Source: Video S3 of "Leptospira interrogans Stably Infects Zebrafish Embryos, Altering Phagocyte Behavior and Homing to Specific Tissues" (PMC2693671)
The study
The authors inject L. interrogans serovar Copenhageni, the spirochete bacterium that causes leptospirosis, into the caudal vein or hindbrain ventricle of transparent wild-type (AB) zebrafish embryos, and use live microscopy to follow the early encounter between bacteria and host cells. Embryos at this age have innate but not adaptive immunity.

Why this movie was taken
It shows, at high magnification, cells that the caption calls infected, in the hindbrain ventricle. Embryos were generally injected at about 24-30 hours post fertilization with roughly 10 to 100 bacteria. The movie is a single greyscale panel that appears to be widefield DIC (transmitted light), with no fluorescent marker shown; whether these bacteria were stained with SYTO 83 is not stated. A white arrow marks the lowermost cell of the group. Scale bar 20 µm. There are 84 frames; the frame interval, total duration and time after infection are not given, and no clock is printed.

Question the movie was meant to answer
How do the shape, surface and contents of infected cells, especially the one at the arrow, behave over time?

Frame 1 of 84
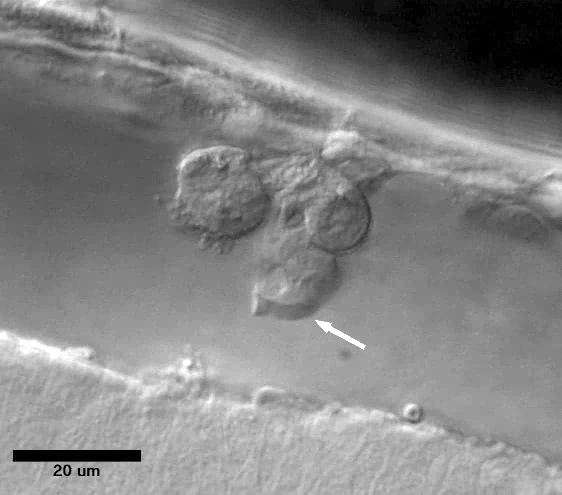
The hindbrain ventricle is a fluid-filled brain cavity, closed above by a thin roof and skin and bordered below by neuroepithelium, whose faint striations fit elongated cells spanning the wall. In zebrafish embryos of about this age, phagocytes recruited into the injected hindbrain are predominantly macrophages, because neutrophils are not yet fully differentiated (PMC4348563). Such cells push out ruffles and lamellae with actin and enclose prey in phagosomes. The cells here are probably macrophages, but no marker confirms this. The movie asks whether cells carrying *Leptospira* keep a working cortex and active membrane, and what happens to their contents.

At this moment several cells hang together from the roof into the fluid, apparently attached through a stretched, granular cell region. The leftmost cell, about 15 µm across, has a coarse, granular interior and small knobbly projections on its lower margin, which could be ruffles or blebs. Its neighbour to the right is a smooth, taut sphere about 10 µm wide with a second contour just inside its edge, perhaps a rounded cell with a large nucleus or vacuole. The arrowed cell holds its granular contents above a thin, clear rim ending in a raised edge, which suggests a lamella or membrane fold. DIC can show a single free leptospire in ventricular fluid, as another movie of this study does, but none is discernible here, and bacteria packed among granules would be hard to recognise. Infection therefore rests on the caption. One frame cannot separate active ruffling from injury.

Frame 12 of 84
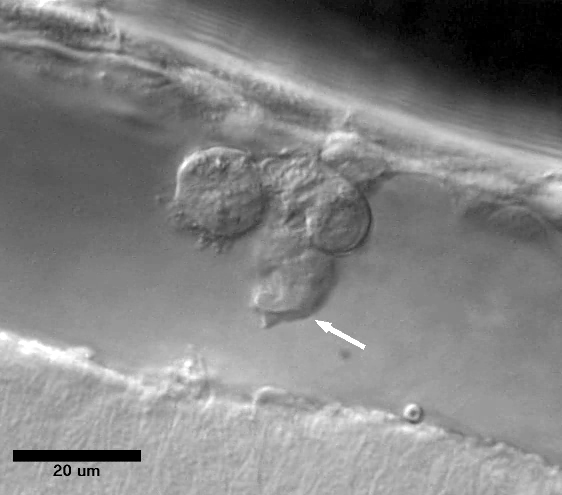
The arrowed cell is remodelling its free margin while its attachment to the group holds, which suggests a working cortex. The clear rim at its tip narrows as granular cytoplasm moves down toward the edge by a little over 1 µm. Meanwhile the upright fold slides about 2.5 µm down and along the margin toward the arrow and shortens into a small pointed projection. The slide is steady through the interval, so this is continuous remodelling rather than one collapse of the rim.

In motile macrophages, a dense actin meshwork keeps granules out of lamellae and ruffles. The actin here has probably been partly dismantled or pulled back, letting the cell's contents advance. The folded, pointed edge fits a ruffle better than a rounded pressure-driven bleb, though a tilt of this hanging cell could also contribute.

The leftmost cell keeps its knobs while its granular texture rearranges slightly. The round neighbour stays taut and keeps the second contour inside its edge, perhaps a vacuole or nuclear boundary. No cell visibly bursts or detaches, and bacteria remain unresolved.

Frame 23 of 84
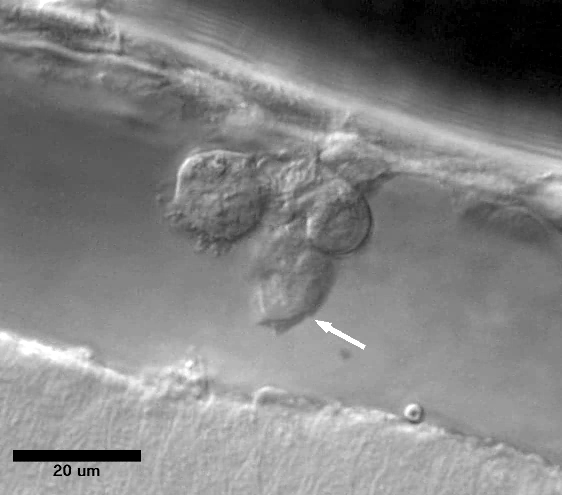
The arrowed cell keeps reshaping its free end while staying attached to the group. Its pointed fold travels another 2 µm along the lower margin toward the arrow, at the same steady pace as before, and becomes shorter and broader. The rounded, clear-edged pocket beside it flattens out, and the cytoplasm now tapers into the tip.

A ruffle could move this way if actin assembled on one side of the fold and disassembled on the other, or if a flowing cortex carried the fold along. Relief close to the tip follows the fold in part, but granules deeper in the cell barely move or drift about half a micrometre the opposite way. Rigid sideways movement of the whole cell is therefore unlikely, although a slow turn of the hanging body could contribute. The cell does not balloon or visibly lose its contents, which argues against lysis so far.

The leftmost cell keeps its knobs, and a small ring-like body becomes clearer beneath its upper surface, possibly a vacuole or phagosome coming into focus. The gap between the round neighbour and the stretched cells beside it has nearly closed, so the group is packing more tightly. The round neighbour's inner contour persists, and bacteria remain unresolved.

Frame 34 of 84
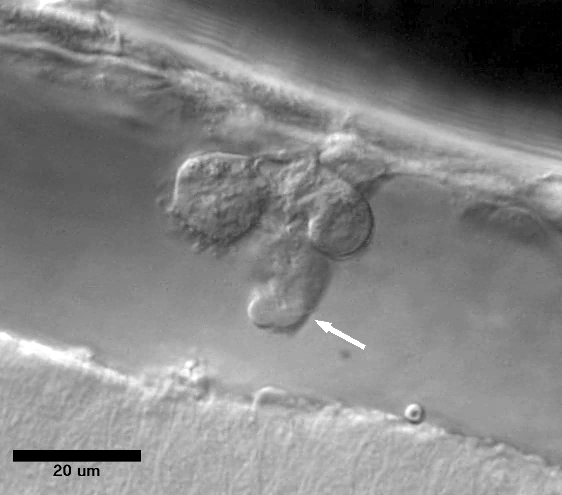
The arrowed cell pushes out a new, smooth, blunt lobe on the flank of its tip away from the arrow. It appears within a few frames near the middle of the interval, then enlarges more slowly downward. The older pointed fold does not turn into it: the fold keeps sliding about 2 µm toward the arrow and flattens to a low point, and a shallow notch marks where the lobe meets that older margin. Granular cytoplasm mostly stays behind the lobe.

A fast eruption followed by slower growth fits a bleb, in which pressure drives cytosol into membrane that lacks an actomyosin cortex (PMC7817837). A blunt pseudopod, with new actin pushing the edge and excluding granules, is also possible without an actin marker. Earlier I favoured a ruffle over a bleb; this rounded lobe makes blebbing a stronger candidate here, while the moving fold may still be a ruffle. Two kinds of edge coexist, so whole-cell rolling alone explains this poorly, although the upper body also shifts by less than 1 µm.

A ring-like body about 2 µm wide shows briefly at the lobe's base and fades by the end, perhaps a vesicle passing through focus. The lobe stays bounded and no contents visibly escape. The neighbours largely keep their shapes, so the change is local to this cell, but blebbing could reflect either motility or injury.

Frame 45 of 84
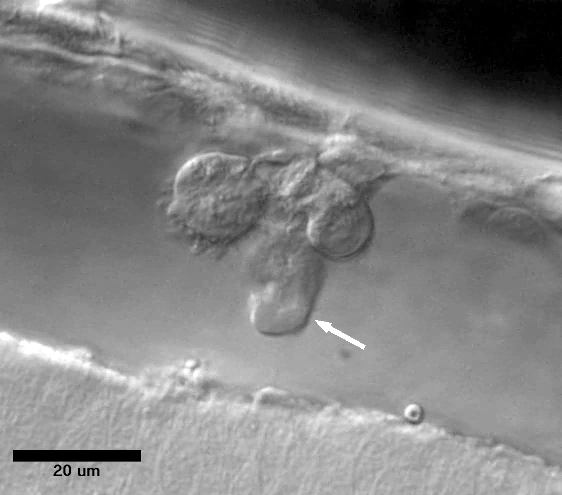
The arrowed cell turns its one-sided bulge into a broad, clear cap across the whole free end. The notch in the lower margin disappears early and the last low point of the old fold is smoothed away, as the lobe's edge becomes continuous with the side by the arrow. The cap then deepens more slowly, and an irregular fold builds up where it meets the granular cytoplasm on the side away from the arrow.

Cytosol has probably spread sideways beneath the membrane while granules stay back, held by a cortex remaining at the cap's base or excluded by new actin within it. The arrow-side wall of the upper body moves about 1 µm inward, but the granules beside it shift the same way, so the body is at least partly swinging into line with the tip rather than simply squeezing fluid out. The cap persists without rounding back or visibly rupturing, so it could be a stable bleb-like pseudopod or a bleb that has not been retracted; motility and injury both remain possible.

The leftmost cell keeps its knobs, while a notch sharpens between its upper shoulder and a thin ridge linking it to the rest of the group, so its shoulder looks rounder. The round neighbour changes little, and bacteria remain unresolved.

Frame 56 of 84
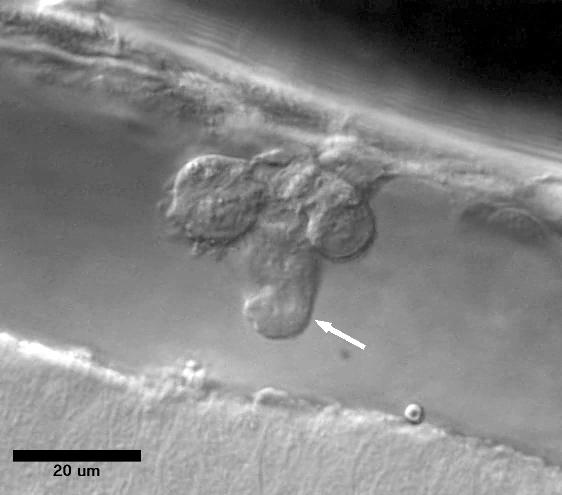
The arrowed cell is now remodelling its clear cap rather than simply enlarging it. The irregular fold on the side away from the arrow first thickens at the cap's base, then swells outward into a small, knobby lobe with a slight notch beneath it. The squarish cap rounds and extends by less than a micrometre, and its boundary with the granular cytoplasm becomes less distinct.

A cortex is probably re-forming under the cap while membrane and cytosol push out at its flank, as a secondary bleb or a ruffle. Granules entering the cap would blur the boundary, but a slight focus shift could too. Such localized, sequential changes favour a cortex that still responds over passive swelling, though an injured cell can also bleb repeatedly.

The round neighbour's smooth edge becomes slightly uneven where it meets the group, so it may be less taut, and its inner contour persists. The leftmost cell keeps its knobs. No cell visibly ruptures, and bacteria remain unresolved.

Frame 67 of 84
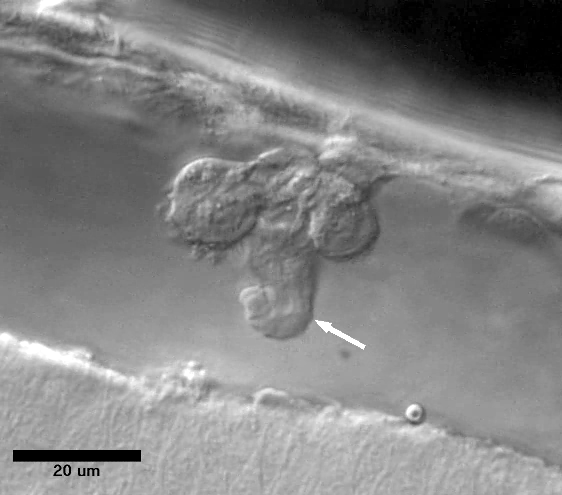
The arrowed cell is folding its flank lobe into a rounded, ring-like structure about 5 µm across, while the outline of the rest of its tip holds still. The knobby lobe first becomes squarer; then, within a few frames late in the interval, its upper edge rises and curls until a raised rim surrounds a shallower centre. The notch beneath the lobe and the small ridges beside it meanwhile slide along the margin toward the tip, the same direction the first fold took. Protrusions thus form at the flank while the surface appears to move away from it, which fits cortical flow, though a slow turn of the tip could look similar.

A curled ruffle or macropinocytic cup could look like this, with actin supporting the rim around a hollow. A bleb seen partly face-on, or a vacuole beneath the membrane, would also fit. Neither closure of a cup nor captured prey is visible, so uptake is only a guess. The sculpted form favours active cortex over passive swelling.

The round neighbour bulges about half a micrometre farther into the fluid, and its margin roughens. Its textured interior and persistent inner contour, possibly a nucleus, make a whole cell likelier than a large vacuole. The leftmost cell begins to sink as a whole, by about 0.4 µm, carrying its knobs with it. No cell visibly ruptures.

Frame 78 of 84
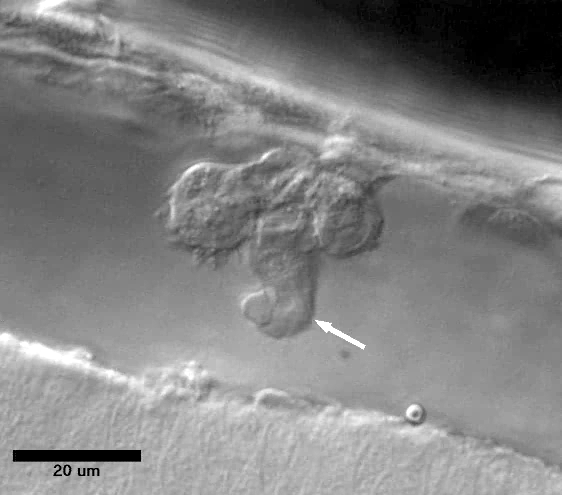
The arrowed cell is smoothing its sculpted flank lobe into a clear, rounded compartment. By the middle of the interval the raised rim has lost its squarish shape. A thin curved boundary then sharpens between the lobe and the cytoplasm, while the side by the arrow stays almost still.

A bleb would fit: cytosol rounds out loosened membrane, and old cortex left at its base marks the inner boundary. A cup sealed into a macropinosome, or a vacuole pressed against the surface, could look similar. Because no closure is visible and the smooth lobe persists, I now favour a bleb or vacuole over the open cup I proposed earlier.

Granular cytoplasm stays above the lobe, where a rounded body, possibly the nucleus, becomes clearer, perhaps through a slight focus shift. The leftmost cell sinks bodily by about 0.7 µm: its top, granules, lower edge and knobs all move down together while the roof stays almost still, so its attachment is probably stretching or slipping rather than its shoulder alone reshaping. Fine strands show on its underside toward the arrowed cell, possibly fibres or folds under tension. The round neighbour pushes its margin out by another half to one micrometre and gains a clear peripheral crescent outside its inner contour, suggesting cortical remodelling there. No cell visibly ruptures, and bacteria remain unresolved.

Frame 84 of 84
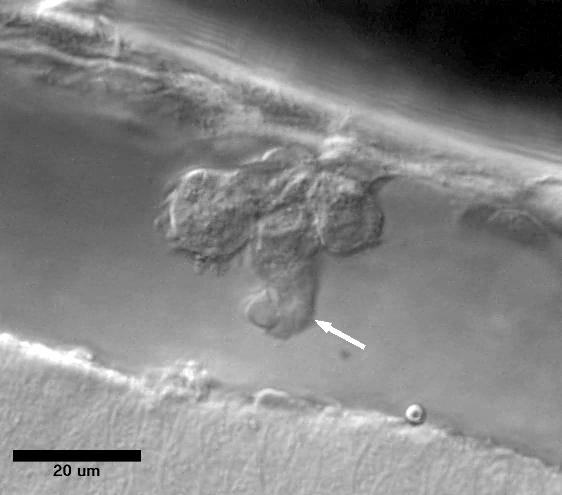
The leftmost cell suddenly drops, the clearest event of this short interval. It sinks as a whole by about 0.9 µm, most of it in the last three frames and still accelerating, while the roof, the arrowed cell and the round neighbour hardly move. At the same time the smooth contour joining its shoulder to the ridge beside it breaks, leaving a thinner strand between them. Part of its attachment has probably slipped or given way, although pulling by neighbouring cells or a movement in depth could contribute. It keeps its knobs and stays in contact with the group, and its granules look sharper, so part of it may also be moving into focus.

The arrowed cell draws its clear flank lobe slightly inward, and the lobe's sharp outer wall gives way to a rounded contour with a fainter rim outside it. A bleb being retracted as cortex re-forms beneath its membrane would fit, as would a vacuole settling into the cytoplasm. The tip also blurs while the ventricle floor stays sharp, so the hanging cell may instead be tilting out of focus. The round neighbour keeps its inner contour.

Across the movie, the arrowed cell repeatedly reshapes one end while remaining attached, without visible rupture. This favours a working, contractile cortex, but cannot separate motility from blebbing under stress. Bacteria, uptake and intracellular killing are never resolved, so infection still rests on the caption.

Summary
Several cells, probably macrophages though unmarked, hang from the roof of the hindbrain ventricle and keep remodelling their surfaces. Such cells shape themselves with an actin-myosin cortex: actin pushes or supports membrane, and contraction can drive cytosol into loosened patches as blebs. Real time is unknown, so I use frame numbers.

The arrowed cell starts with granular cytoplasm above a clear rim and a raised fold (frame 1). The fold slides steadily along the margin toward the arrow, about 2 µm every 11 frames, and the end tapers to a point (frame 23). A separate blunt lobe then erupts on the opposite flank (about frame 29), while the old fold persists to frame 34, and the lobe spreads into a broad, clear cap (frame 45). Activity next narrows to that flank, which forms a knobby lobe (frame 56), a ring-like fold (frame 67) and a smooth, clear compartment (frames 78–84). The tip ends about 3 µm deeper in the fluid.

The round neighbour changes from smooth to uneven. The leftmost cell keeps its lower knobs and sinks as a whole by nearly 3 µm, about 0.9 µm of it shared with the roof; it drops abruptly in the last three frames as its shoulder pulls away from a connecting ridge. No cell visibly ruptures or leaves the group.

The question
The movie answers this partly. Shape and surface are clear: the arrowed cell repeatedly reshapes its free end while remaining attached (frames 1, 23, 45, 67 and 84). It does not simply swell, and the local, successive changes favour a working cortex. Blebbing under stress and motility cannot be separated, and turning, tilt or focus drift may contribute, especially near the end.

Contents are only partly answered. Granules leave the cap largely clear (frame 45), and a clear compartment appears late (frames 78–84), but it could be a bleb or a vacuole. Bacteria are never resolved, although another movie of the study shows a free leptospire by DIC. Without an uninfected cell for comparison, none of this can be attributed to infection.

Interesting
1. The arrowed cell makes new protrusions repeatedly on the flank away from the arrow (about frames 29, 50 and 63), while folds and notches at its margin travel from that flank toward the tip and arrow. This could be a locally weak cortex or front-like polarity with cortical flow; a slow turn of the hanging cell could mimic the flow. I am confident of the locations and direction, not the cause. Imaging actin, myosin and membrane reporters in 3D would separate these, as expanding blebs lack an actomyosin cortex (PMC7817837).

2. The round neighbour loses its smooth, taut outline as its margin roughens and moves about 2 µm outward (frames 1–84). It could be a rounded cell becoming active, or an early stage of injury. The change is fairly clear, its meaning uncertain. A macrophage reporter with annexin V and a membrane-impermeant dye would help.

3. The leftmost cell sinks faster and faster after about frame 56 and drops about 0.6 µm in the last three frames, while its neighbours stay put. Its attachment to the connecting ridge may be failing or being released, or another cell may be pulling it. The movement is clear, the cause a guess, and the movie ends before showing whether it detaches. A longer recording with membrane and adhesion reporters, fluorescent *Leptospira* and mock-injected controls would test it.

